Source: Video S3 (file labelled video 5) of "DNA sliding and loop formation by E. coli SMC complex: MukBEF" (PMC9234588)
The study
The author uses TIRF microscopy with purified proteins, no cells, to test how MukB, its partners MukE and MukF, and ATP act on single DNA molecules.

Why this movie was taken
It tests MukB alone. Phage lambda DNA (48.5 kbp) is attached by both ends to a PEG-coated glass surface, with slack between the ends. It is incubated with 10 nM MukB at 50 mM NaCl, without MukE, MukF or ATP, and without flow. The single grey channel shows DNA stained with Sytox orange; protein is not shown. TIRF lights only a thin layer at the glass, so DNA floating higher looks dim. The printed clock runs from 0.0 to 1764.2 s, about 4 s per distinct frame (inferred). Scale bar 5 µm.

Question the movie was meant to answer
Does MukB alone, without ATP, change the shape or distribution of the tethered DNA, and if so how and over what time?

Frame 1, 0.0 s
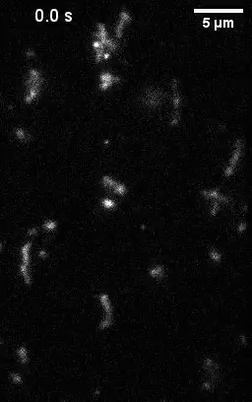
The system is DNA plus one protein, MukB, the SMC subunit of E. coli's chromosome-organising complex. MukB forms a dimer, with long coiled-coil arms joined at a hinge and an ATPase head at each far end. In the full complex, MukF links the heads, MukE binds MukF, and ATP binding and hydrolysis drive head engagement and release. Without these partners or ATP, that cycle cannot run, so any compaction here would have to come from MukB binding, bridging or clustering on DNA. In other work, MukB without ATP condensed nicked circular DNA, though not linear DNA in the same gel assay (PMC8934648), so the outcome on tethered linear lambda DNA is not a given. Low salt, 50 mM, should favour electrostatic contacts.

For now most long DNA molecules look open and slack. Several extend about 4 µm between their presumed anchors, roughly a quarter of lambda's 16 µm contour, so thermal motion can bend the spare length, as in the curved molecules and the broad, blurred ones. A dim, diffuse cloud beside one thin, extended molecule is probably free DNA drifting just above the glass, where TIRF excites it weakly, rather than slack belonging to that tether. The compact bright spots could be closely tethered DNA, fragments or already condensed molecules, so they are not evidence of MukB action. MukB is unseen; only a lasting redistribution of DNA will reveal it.

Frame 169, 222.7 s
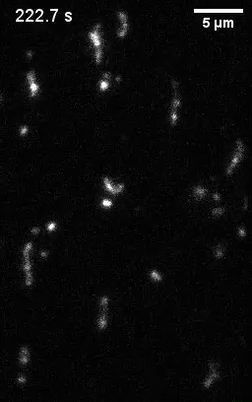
MukB appears to begin gathering slack DNA into local clusters on some tethers. For roughly the first 150 s, the molecules mainly keep bending and spreading thermally. From about 160 s, the left-hand molecule near the top keeps a dense focus toward its lower end, and the DNA above it loses about a third of its brightness, so slack is passing into the focus. From about 205 s the upper right tether, until now a smooth curved strand, shows two beads. The broad coil below the uppermost group is a bright focus in most frames from about 168 s but still loosens now and then, as at 219 s, so its condensation is not yet stable.

Without ATP or MukEF, the likely cause is MukB dimers bridging DNA segments, with each contact bringing in more slack; motor-driven loop extrusion is unlikely. The tethers' ends stay roughly in place, so slack is being redistributed along anchored DNA. The response is uneven: the long left-hand molecule stays extended and only slightly beaded, and the branched DNA at right keeps switching between a diffuse coil and separate spots, as it has since the first minute, so thermal motion still dominates there. Frame-to-frame motion across the field has only just begun to fall by 222.7 s.

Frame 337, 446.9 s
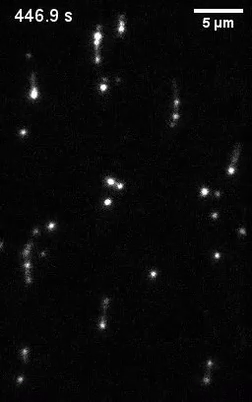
MukB-driven condensation now spreads to most of the slack tethers, each on its own schedule. The lower central tether gains a focus near its lower end from about 230 s, the central curved molecule gathers into two linked foci by about 299 s, and the lowest right-hand tether by about 310 s. The broad coil at right flickers between compact and loose from about 250 s and is a stable spot from about 320 s. On the right-hand tether, a mid-molecule density becomes a bright focus near the lower end. DNA beside the main focus loses roughly a fifth of its brightness there, more than 40% on the lower central tether and about two-thirds on the left-hand molecule near the top, so slack is being drawn in; settling toward the glass would not explain that. On the upper right tether the flank stays constant while its beads brighten, so settling may contribute there.

Short DNA condenses too: isolated spots halve in area at unchanged total fluorescence and nearly stop wandering. Frame-to-frame motion across the field falls to about a third. The staggered onsets suggest nucleation, as reported for B. subtilis SMC, which forms clusters without ATP after a lag (PMC4725763). Some tethers hold two foci that do not merge here, perhaps because tension between the anchors opposes further gathering. Even the long left-hand molecule carries one modest focus from about 245 s, though most of it remains extended.

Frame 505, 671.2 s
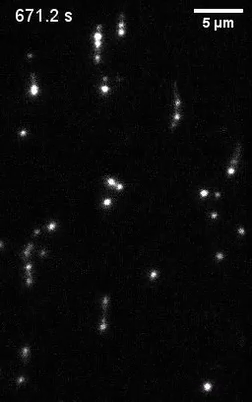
MukB-driven gathering has largely reached a plateau: most tethers keep the foci they had, with dim DNA still stretched beside them. Little new slack is drawn in. The right-hand tether gains only a faint second density in its extended stretch, from about 550 s, and the long left-hand molecule stays beaded rather than collapsing. Two main foci shift abruptly by about 0.2 µm and then jiggle about half as much: the left-hand one near the top at about 530 s and the right-hand one at about 614 s. Each may have gained a contact, either another MukB bridge or the glass.

The exception is the lowest right-hand tether. Its two linked foci persist through 620 s; by 624 s they are replaced by one blurred spot just beyond the former lower focus, which is compact 4 s later and still there at 671.2 s. The upper attachment probably failed, or the DNA broke near it (perhaps through dye photodamage), letting the molecule recoil to its remaining anchor. Collapse within one 4 s step contrasts with the slow nucleated clustering, so it is unlikely to be MukB pulling actively. It supports the earlier idea that anchor tension keeps foci apart. However, slack naked DNA would also recoil, so the spot's compactness probably reflects MukB bridging without proving it.

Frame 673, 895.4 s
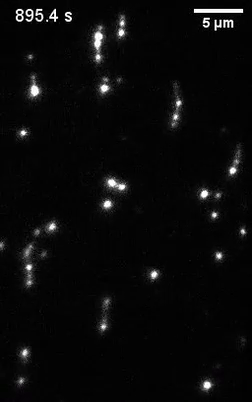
MukB-bound DNA holds its plateau: for another 224 s, nearly every tether keeps the same foci in about the same places. On the upper right tether, two foci remain roughly 1.5 µm apart with dim DNA on either side, and the central linked pair stays separate. Either individual MukB bridges are long-lived, or they exchange while enough contacts remain to hold each cluster. Anchor tension probably balances bridging, so foci only jiggle and neither grow by taking in flanking DNA nor merge. The right-hand tether's second density stands out from the strand about as much at 895 s as at 680 s, so it is a held cluster that has stopped growing.

The recoiled molecule at lower right stays a compact spot, although a free lambda-length coil should spread and fluctuate more. At about 716 s it shifts by roughly 0.2 µm and its jiggling falls from about 60 to 20 nm, as if the cluster had gained a further contact, probably with the glass. Surface sticking could therefore also help to keep it compact, alongside bridging or a short remaining length. The field brightens gradually from about 650 s, including isolated spots that have no visible DNA to draw in, so this probably reflects illumination or display scaling rather than further condensation.

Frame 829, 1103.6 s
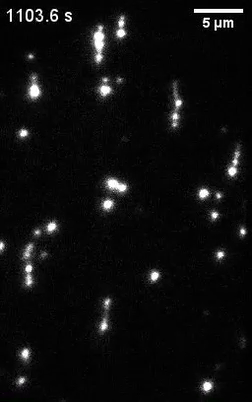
MukB-bound DNA stays on its plateau, with no measurable tightening of the DNA between and beside the main foci. On the lower central tether, the compact upper density and the thin strand linking it to the lower focus keep the contrast they have had for several minutes. The right-hand tether's secondary cluster persists above its main focus, supporting the earlier suggestion that it is a real, stable cluster. The upper right tether keeps its two foci about the same distance apart, and the faint bead below them, near the lower anchor, is present throughout, as it has been since the foci formed.

A bead that holds its place for so long next to a brighter focus probably marks DNA locked by its own MukB bridges or pinned close to the anchor. The remaining slack must be scarce, or the tension too high, for bridging to take in more. No foci merge and no extended molecule collapses, which fits stable bridging better than a processive motor. The continued brightening includes isolated spots and the DNA-free glass, so it does not by itself show further condensation.

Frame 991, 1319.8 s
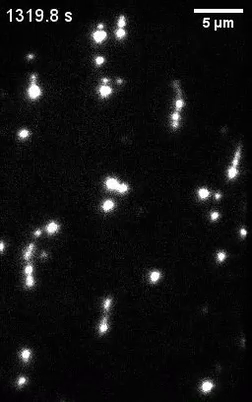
MukB-bound DNA stays on its plateau almost everywhere, but the dense molecule at the left of the uppermost group reorganises abruptly. Through 1196 s it is a continuous, elongated mass reaching a smaller lower focus. By 1200 s, one time step later, a gap has opened. The upper part is still elongated at first and rounds up by about 1224 s, leaving two compact clusters about 2.5 µm apart and a small bead at the molecule's upper tip. All persist to 1319.8 s.

Probably the linking DNA broke, perhaps through dye photodamage, and each part retracted toward its own anchor. The link was continuous until one step before the gap, which argues against slow drainage of its DNA into the clusters. The upper part takes about 24 s to round up, far longer than the separation itself, so MukB bridging may have gathered DNA once tension was released.

Elsewhere the clusters hold: the upper right tether keeps its two foci and the bead below them, and the right-hand tether's secondary cluster remains separate from its main focus. MukB contacts on intact tethers are therefore stable for many minutes.

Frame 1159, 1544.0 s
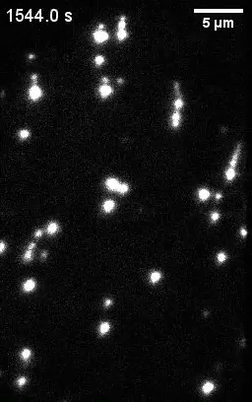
Loss of tension lets MukB-bound DNA compact further in a molecule that had sat at its plateau. Between 1352 and 1356 s, the lower end of the long left-hand molecule separates and its two foci become one short, oblong cluster near the lower end. This cluster keeps changing orientation and jiggles more than before, as if swivelling on a single anchor, and becomes only slightly rounder by 1544 s. The upper DNA stays stretched and beaded, so it probably has its own attachments. The lower part may even be a separate molecule whose upper anchor failed.

Collapse within one 4 s step points to breakage or detachment followed by elastic recoil. The two foci join as soon as tension no longer holds them apart, and MukB bridges probably keep the cluster compact afterwards; any slower internal rearrangement is slight. The lower central tether also loses its connecting strand between 1524 and 1528 s, leaving two separate spots, of which the lower now jiggles more, probably by breakage.

On the upper right tether, the lowest bead blends gradually into the focus above, probably because the image is softening. The right-hand tether's secondary cluster persists, so intact anchored DNA is still at its plateau.

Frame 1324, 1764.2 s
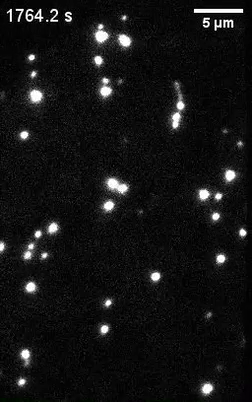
Breakage now releases three more molecules from tension, and their MukB-bound DNA settles into compact clusters. Between 1624 and 1628 s, the right-hand tether loses its stretched strand and secondary cluster, leaving one compact focus near the lower anchor and a faint spot near the former upper end. The molecule at the right of the uppermost group splits similarly in the same 4 s step. At about 1680 s, the left-hand molecule near the top parts from its upper bead, and the two pieces sit farther apart. The freed clusters swing and change outline more than before, as expected once only one anchor holds them.

Remnants on both sides point to broken DNA rather than failed anchors, probably from accumulating dye photodamage; intercalating dyes are known to cause light-induced DNA breaks (PMC6868158). The fast recoil is elastic, while the lasting compactness fits ATP-independent MukB bridging.

The upper right tether remains stretched, with its lowest bead distinct again, so its earlier blending was probably only blur. Sharper focus from about 1744 s makes all clusters look smaller and the long left-hand molecule more beaded, without showing further condensation. Overall, slack DNA gathered within minutes; the late collapses mainly followed lost tension.

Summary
MukB, the SMC subunit of E. coli's MukBEF, is here the only protein on lambda DNA held at both ends. Without MukE, MukF or ATP its motor cycle cannot run, so it can gather DNA only by binding, bridging or clustering. At 0.0 s most long molecules are slack and thermally mobile. From about 160 s, DNA concentrates into lasting foci, and by 446.9 s most slack tethers carry them, often with dimmer, straighter DNA alongside. Short, isolated DNA spots tighten and still over the same minutes. Onsets vary between molecules, which suggests nucleation followed by recruitment of neighbouring slack.

Most tethers then hold a plateau, probably because anchor tension balances bridging. Foci rarely merge, and anchored DNA stays extended. One tether recoils into a spot within 4 s at about 624 s. From about 1200 s, five more molecules split or collapse, each within one 4 s step (at about 1200, 1356, 1528, 1628, when two go together, and 1680 s), probably through breakage or detachment. The released DNA stays compact to 1764.2 s. MukB itself is never seen, so its role is inferred.

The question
Partly answered. With MukB and no ATP, tethered DNA changes from broad, mobile molecules (0.0 s) to local bright foci (446.9 s). It starts within about 3 minutes and is largely complete by about 7.5 minutes, while frame-to-frame DNA motion falls to about a third of its starting value. The 895.4 s frame shows the plateau: foci persist while tethers remain stretched between anchors. On three of four tethers measured, flanking DNA dims as foci brighten, by about a fifth to two-thirds, which supports true redistribution; on the upper right tether it does not.

The late compact spots (1319.8 and 1764.2 s) mainly follow lost tension, so they should not be counted as simple continued condensation. Nor should the gradual brightening after about 650 s, which affects the whole field. Because this movie has no protein-free control and no visible MukB, it cannot by itself exclude effects of dye, surface or settling, or separate bridging from other binding modes. A few foci step and then jiggle less, which may be surface sticking.

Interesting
1. Neighbouring foci on one tether stay apart, as on the upper right tether from 446.9 to 1764.2 s. Tension may oppose merging, or MukB contacts may be too stable to rearrange. On the lowest right-hand tether and the long left-hand molecule, two foci became one as soon as an end was released, which favours tension. The observation is firm, the cause uncertain. Varying tether slack and photobleaching labelled MukB would help separate these.

2. Most splits come late, in stretched DNA between or beside clusters. Photodamage is likely, but condensation may raise tension and promote failure, or bridges may hold broken DNA together and delay visible separation. I am moderately confident of breakage, less so of MukB's part. Lower light doses and protein-free controls would test it.

3. On several tethers the main focus forms toward the same end (446.9 s: left-hand near the top, right-hand, lower central). Residual flow, surface contacts or a sequence preference could bias nucleation. With so few molecules, this may be chance. End-labelled DNA, mapped over many tethers with reversed loading flow, would test it.

